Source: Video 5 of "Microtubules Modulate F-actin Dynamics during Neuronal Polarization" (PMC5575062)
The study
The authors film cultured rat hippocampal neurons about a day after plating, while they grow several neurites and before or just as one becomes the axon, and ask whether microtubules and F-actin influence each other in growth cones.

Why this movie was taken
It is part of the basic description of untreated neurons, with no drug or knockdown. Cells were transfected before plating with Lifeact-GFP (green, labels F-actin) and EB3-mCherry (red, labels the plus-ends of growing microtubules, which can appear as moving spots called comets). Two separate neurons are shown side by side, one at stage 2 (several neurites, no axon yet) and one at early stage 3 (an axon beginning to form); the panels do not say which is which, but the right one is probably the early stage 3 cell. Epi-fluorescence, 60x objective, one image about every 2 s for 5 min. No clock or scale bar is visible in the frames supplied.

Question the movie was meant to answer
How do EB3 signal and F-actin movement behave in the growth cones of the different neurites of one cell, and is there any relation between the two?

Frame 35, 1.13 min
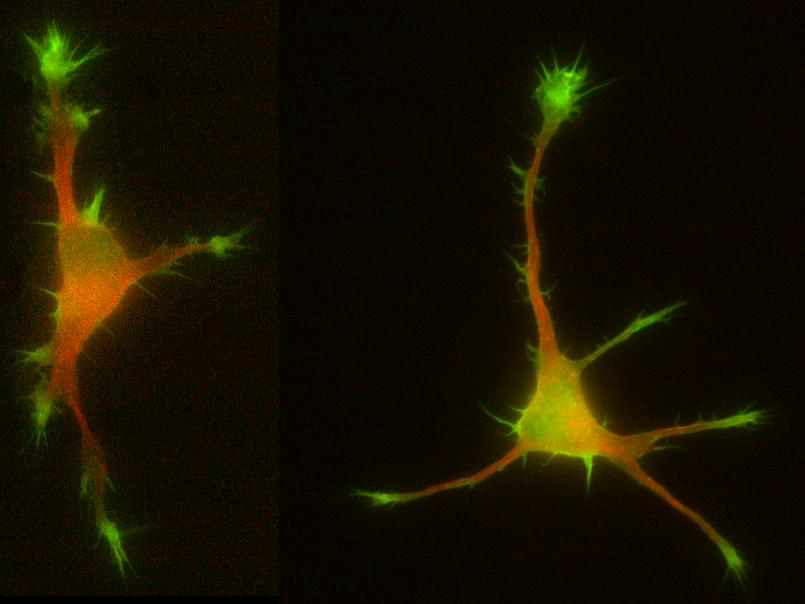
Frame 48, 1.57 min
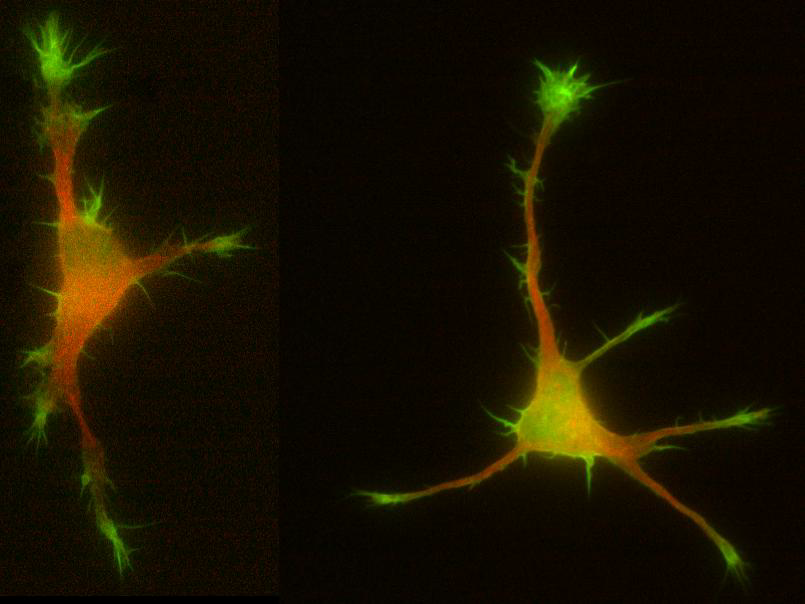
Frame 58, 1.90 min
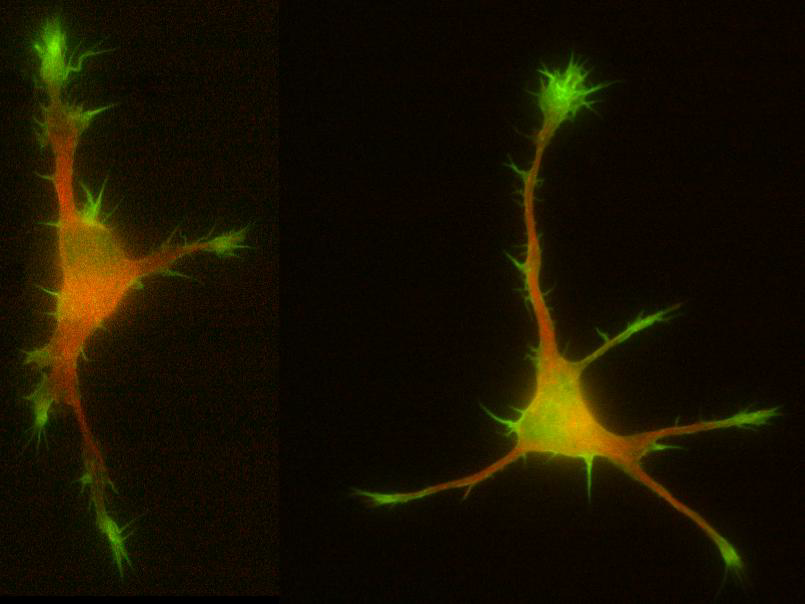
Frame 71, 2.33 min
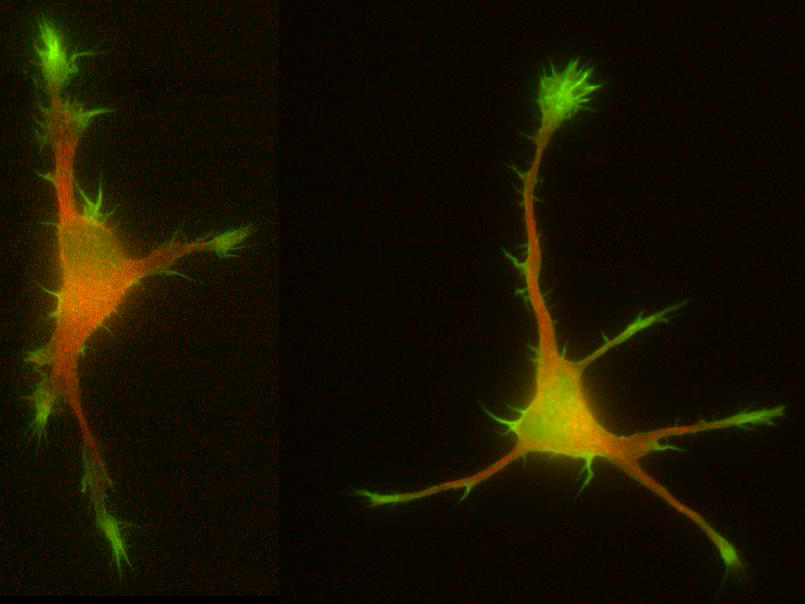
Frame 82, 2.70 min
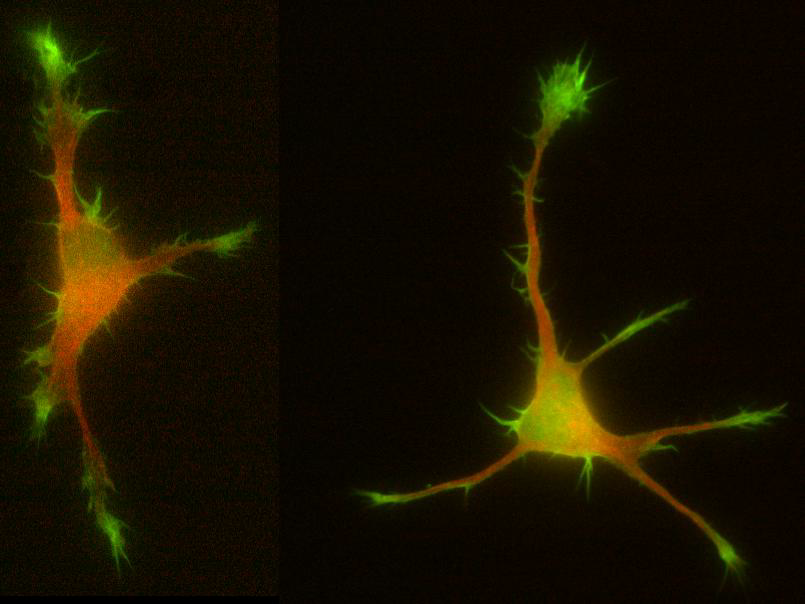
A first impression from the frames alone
A straight filopodium curls into a hook before it is withdrawn, and the sequence recurs at other sites. The frames show a long straight filopodium at about 1.57 min that is hooked by 1.70 min and a stub by 1.83-1.90 min. The notes record similar sequences on the side protrusion of the upper process (about 3.8-4.3 min) and on the presumed axon's cone (4.67-4.93 min). The background treats actin movement as growth-cone flow and does not describe bending as a step in filopodial removal. Established knowledge: filopodia can buckle or twist under rearward pull or torsion of the actin core. Inference: the tip may lose adhesion while pull continues, so curling would mark the switch to retraction. Its occurrence at several sites in two cells makes it worth quantifying. A projection of out-of-plane swinging could look the same in epi-fluorescence.

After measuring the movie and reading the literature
Some nerve-cell filopodia fold before being reeled in
Some of the thin actin-filled fingers of two young neurons fold into a hook as they are drawn back, in one well-traced case before any shortening, but others shorten while straight and some bent ones straighten again, so folding is one way back rather than a required switch.

What cannot be tested here comes first: the movie has no adhesion, cofilin or myosin marker and no depth information, so cause is inferred, and the census is by eye, unblinded and incomplete.

Filopodia are thin fingers stiffened by a bundle of actin. Actin is added at the tip and the bundle slides rearward, so a finger shortens when sliding outruns assembly. The first reader saw fingers curl before they vanished and suggested that curling marks a switch to retraction.

The hooks are real at 3 of 3 named sites, in two cells. At the base of the stage 2 side neurite a straight filopodium hooks within about 6 s and is soon a stub. The side protrusion of the upper process hooks and draws in to a blob, from which a thin new filopodium grows. On the axon cone a filopodium is straight for at least 16 s, then bends from about 20 to 135 degrees in 18 s, and is a stub when the movie ends.

Bending clearly precedes shortening in 1 of these 3: the axon-cone contour is not reduced during the first 12 s. In the side protrusion, and in a further right-neurite event, shortening accompanies bending. The axon-cone hinge moves inward at 1.03 px/s, roughly 5 um/min by the Fig 4d scale bar, near the 5.13 um/min reported for stage 2 flow. The side-protrusion hinge is about three times slower.

It is not an optical trick of straight rods, which cannot project as hooks, and drift is below 2 px. The axon-cone tip does dim while swinging, so some tilt is possible.

As a rule, the switch idea fails. Of 18 events listed, 10 bend and shorten, of which at least 3 re-extend; 5 shorten or vanish without a clear hook, one of them traced; and 3 bend without being removed. Direction is not fixed: two filopodia at the first site hook to opposite sides. Of five other movies, one shows the full sequence (Video 3) and two show bending without clear removal.

The paper's text does not mention filopodia; Figure 4 shows these cells but analyses only treadmilling and EB3 kymographs. Rat hippocampal growth-cone filopodia are already known to bend at the cofilin-to-fascin border and to kink and collapse near the base (PMC9068697), and filopodia of other cells buckle, coil and shorten (PMC8960877). Hippocampal filopodia also rotate while moving backward (PMC5736583).

I conclude: a new case of a known behaviour. What is left as new is the order and hinge track of one event, and hooks on soma and shaft as well as growth cone.

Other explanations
(1) Straight filopodia swinging out of focus: about 3%. A straight rod projects to a straight line, so it cannot make a hook; in C contour and width hold to frame 145-146. Against my reading: C's distal part dims from 65 to 19, so some tilt or thinning is possible. (2) Rotation of a filopodium already bent at a fixed angle: about 7%. In C the distal part first points forward and ends pointing backward, which a fixed bend turning about the shaft cannot do; a changing 3D helix is not excluded. (3) Active twist and coiling of the actin core (PMC8960877): about 25-30%, as cause or contributor. 8 of 10 hooks looked clockwise, 2 of 10 the other way (second filopodium at A, soma-top spike); unblinded, so no handedness is claimed. (4) Compression against an anchored tip: fits the zigzag at 46-74, not C, whose tip swings freely. (5) Passive drag or medium flow: under 5%; neighbours do not move together and two filopodia at site A turn opposite ways. (6) Phototoxic collapse: under 5%; hooks occur throughout and filopodia regrow. (7) Lifeact changing bundle stiffness: cannot be excluded, all five opened movies carry Lifeact.

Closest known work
Nearest: PMC9068697 (opened in passages), rat hippocampal growth cones with Lifeact and cofilin at 3 s: same cell type and similar probe; filopodia bend at the border of the cofilin-rich base and fascin-rich tip, and bundles kink and collapse near the base. Left as new here: the time order and hinge track of one fully traced fold-then-withdraw event, and hooks on soma and neurite shaft as well as the growth cone. PMC8960877 (opened in passages): filopodia bend, buckle, coil, shorten and pull through actin twist and retrograde flow, in non-neuronal cells on glass or in collagen. PMC5736583 (opened in passages): hippocampal growth-cone filopodia move backward with right-screw rotation in 3D; no hooks in the passages read. PMC4939473, PMC3605414 and PMC13578904: search results only.

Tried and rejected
Clockwise handedness: 8 of 10 by eye, but two filopodia at the same site hook in opposite directions, so rejected. Random mirroring of the Video 2 and 6 montages was set up for a blinded count but gave too few events. Automatic tracing failed for A, the second filopodium at A, the side-neurite control and part of B; those lengths are not used. Hinge at flow speed as a general rule: B does not fit. Out-of-plane swinging of straight filopodia: rejected on geometry. Tests that could not be run: 3D imaging, tip-adhesion, cofilin/fascin or myosin markers, a blinded full census. The bent-versus-straight list is from montages of every third frame and is not a rate.

